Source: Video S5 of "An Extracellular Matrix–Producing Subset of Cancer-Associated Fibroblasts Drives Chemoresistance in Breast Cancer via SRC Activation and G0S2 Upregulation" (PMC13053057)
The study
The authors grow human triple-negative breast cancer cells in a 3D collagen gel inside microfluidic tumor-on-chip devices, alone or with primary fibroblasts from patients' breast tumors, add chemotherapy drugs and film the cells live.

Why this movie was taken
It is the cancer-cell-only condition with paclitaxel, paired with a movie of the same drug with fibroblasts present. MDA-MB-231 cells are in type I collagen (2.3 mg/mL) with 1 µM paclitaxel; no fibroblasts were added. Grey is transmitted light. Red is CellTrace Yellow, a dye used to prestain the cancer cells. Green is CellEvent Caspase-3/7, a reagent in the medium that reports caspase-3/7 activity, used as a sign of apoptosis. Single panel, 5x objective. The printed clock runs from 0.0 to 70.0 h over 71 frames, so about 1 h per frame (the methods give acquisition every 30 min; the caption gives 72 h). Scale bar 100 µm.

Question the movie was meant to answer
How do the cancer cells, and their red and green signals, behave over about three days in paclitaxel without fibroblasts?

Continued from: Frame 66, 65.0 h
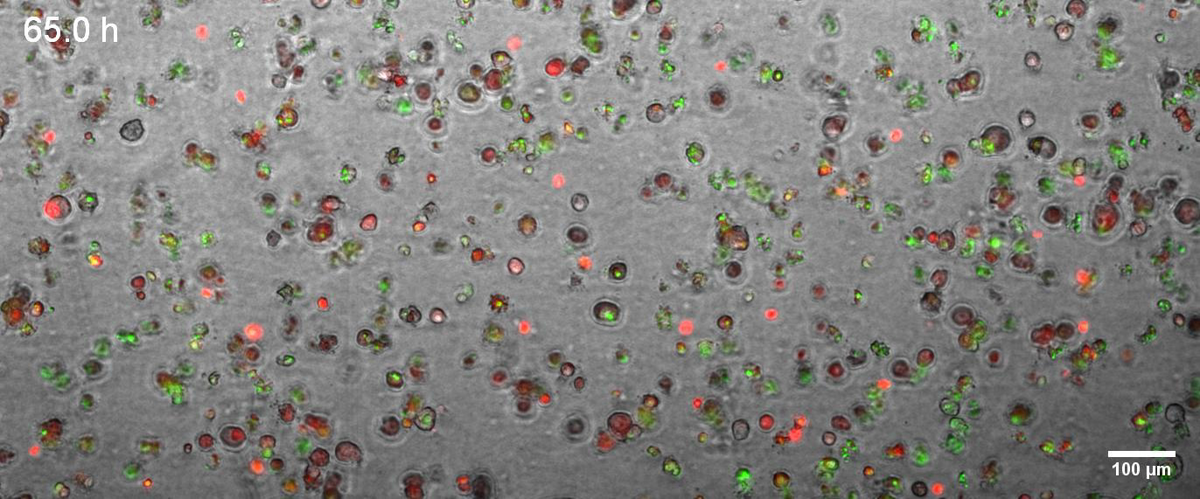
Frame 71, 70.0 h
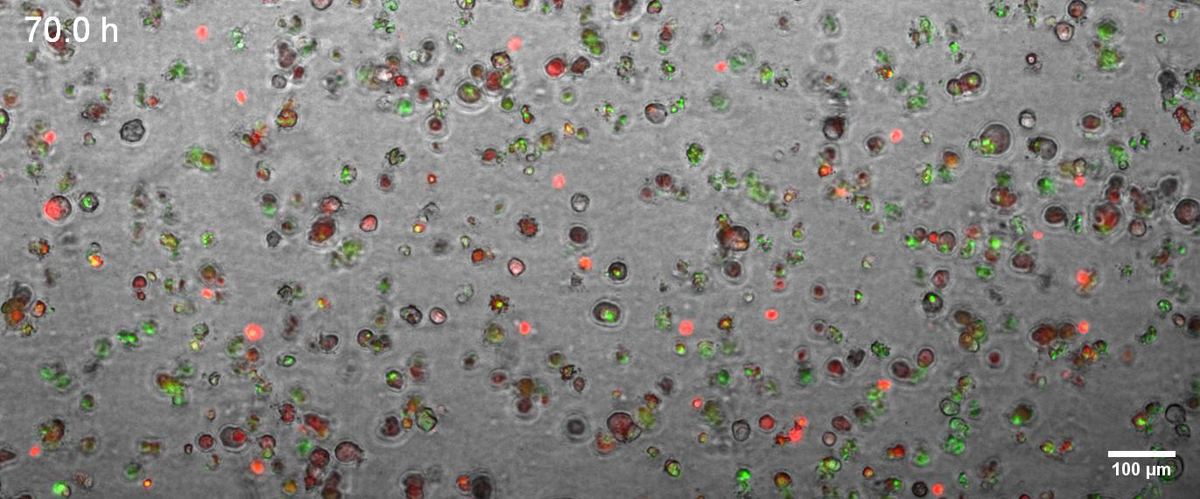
Paclitaxel-exposed cells are still dying one by one as the recording ends, yet total caspase signal falls by about an eighth from 65 to 70 h because old bodies fade faster than new ones appear. One cell in the lower left third shows why. Dark and nearly negative at 65 h, it flares with CellEvent at 66–67 h, then by 68 h is a dim, broken remnant. Probably its membrane failed and the dye-bound DNA dispersed, so some deaths leave only about two hours of signal and some earlier "negative" ones may have been missed.

Elsewhere the reporter follows breakdown. A cell in the right third that crumpled around 60 h gains a bright CellEvent spot only at 68–70 h, and in a labelled doublet in the upper left third, whose partner lobe was already positive, the second lobe roughens by about 68 h and turns positive at 69–70 h. In the right third, a large, smooth cell swells further and loses CellTrace; the caspase-positive pieces on its flank are not new, and its main body stays negative, so it may be losing volume control without detectable caspase activity. Several labelled cells lower down become ragged. The rimmed cell near the left edge stays swollen without bursting.

After 70 h without fibroblasts, death is widespread but incomplete. Some round cells persist, unspread and of unknown viability.

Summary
MDA-MB-231 cells exposed to paclitaxel alone in collagen die one by one over three days. Paclitaxel is known to stabilise microtubules and disrupt mitosis, so an unsynchronised population should respond gradually. At 0 h nearly all cells are round, CellTrace-labelled and caspase-negative. Through 11 h only scattered cells roughen, and one clear new CellEvent-positive cell appears. From 13–20 h more cells shrink, bleb or fragment individually. Death then accelerates: caspase-positive sites rise from roughly five to ten at 20 h to about 35–50 by 29 h and 90–120 by 38 h, and lie in most neighbourhoods by 47 h. Shape loss often precedes CellEvent by hours, though some cells turn positive while still round. Some two-lobed cells last many hours before breaking down, consistent with failed division, although nuclei are unresolved and at least one doublet was a touching pair from the start. Other cells swell, probably through secondary necrosis. Total caspase signal peaks near 62 h and falls by about a sixth by 70 h as older bodies fade, although new cells keep turning positive and some round cells remain. The population never visibly spreads or migrates appreciably.

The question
The movie answers the descriptive question clearly. Without fibroblasts, paclitaxel-exposed cells stay round and nearly stationary, then undergo progressive, asynchronous, widespread but incomplete death. The 0 and 15 h frames show low caspase activity, 20 h early scattered apoptosis, 47 h widespread CellEvent, and 70 h many fragmented, positive bodies. CellTrace-labelled area falls by about 70% by 70 h, against about 30% in the untreated companion movie, so damage and death probably explain more of the loss than dilution or bleaching.

This movie alone cannot show that paclitaxel is the cause, but the companion movies help. Untreated cells carry only about 20 caspase-positive sites at 70 h, against about 270 here, so most death is probably drug-driven. With fibroblasts and the same drug, caspase-positive area is about 40% lower at 56 h and more CellTrace remains at 70 h. That fits partial protection, but each condition is one field and dying fibroblasts may add signal. In the same kind of chip, other work found that fibroblasts blocked doxorubicin-induced death of this line (PMC8034728). Fading signal makes CellEvent at one time an underestimate of cumulative death, and unfragmented cells are not necessarily viable.

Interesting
First, about ten or more bright CellTrace bodies keep their position and brightness from 0 to 70 h without obvious CellEvent, while many cells dim. They may be cells already dead at seeding, or dye-rich debris, that would be miscounted as survivors. Confidence is moderate, since many are out of focus or partly saturated. A membrane-impermeant dye at 0 h and z-stacks would test this.

Second, some remaining cells are much larger by 70 h; one pale, caspase-negative cell in the left third grows from roughly 23 to 38 µm across. Paclitaxel can generate polyploid giant cells from this line (PMC13455339), but cells in the untreated movie also enlarge, and others here swell before necrosis. Confidence in enlargement is high, in any one cause low. H2B and FUCCI reporters with a membrane-integrity dye would separate them.

Third, the cells fail to spread even during the early, low-death period, although this line usually elongates in collagen. Untreated cells in the companion movie also stay mostly round and in place, although many put out thin protrusions and a few elongate. The gel or chip therefore probably explains most of the rounding, and paclitaxel may at most reduce fine protrusions. Confidence is moderate. Gels of different density and drug added after spreading would distinguish these.

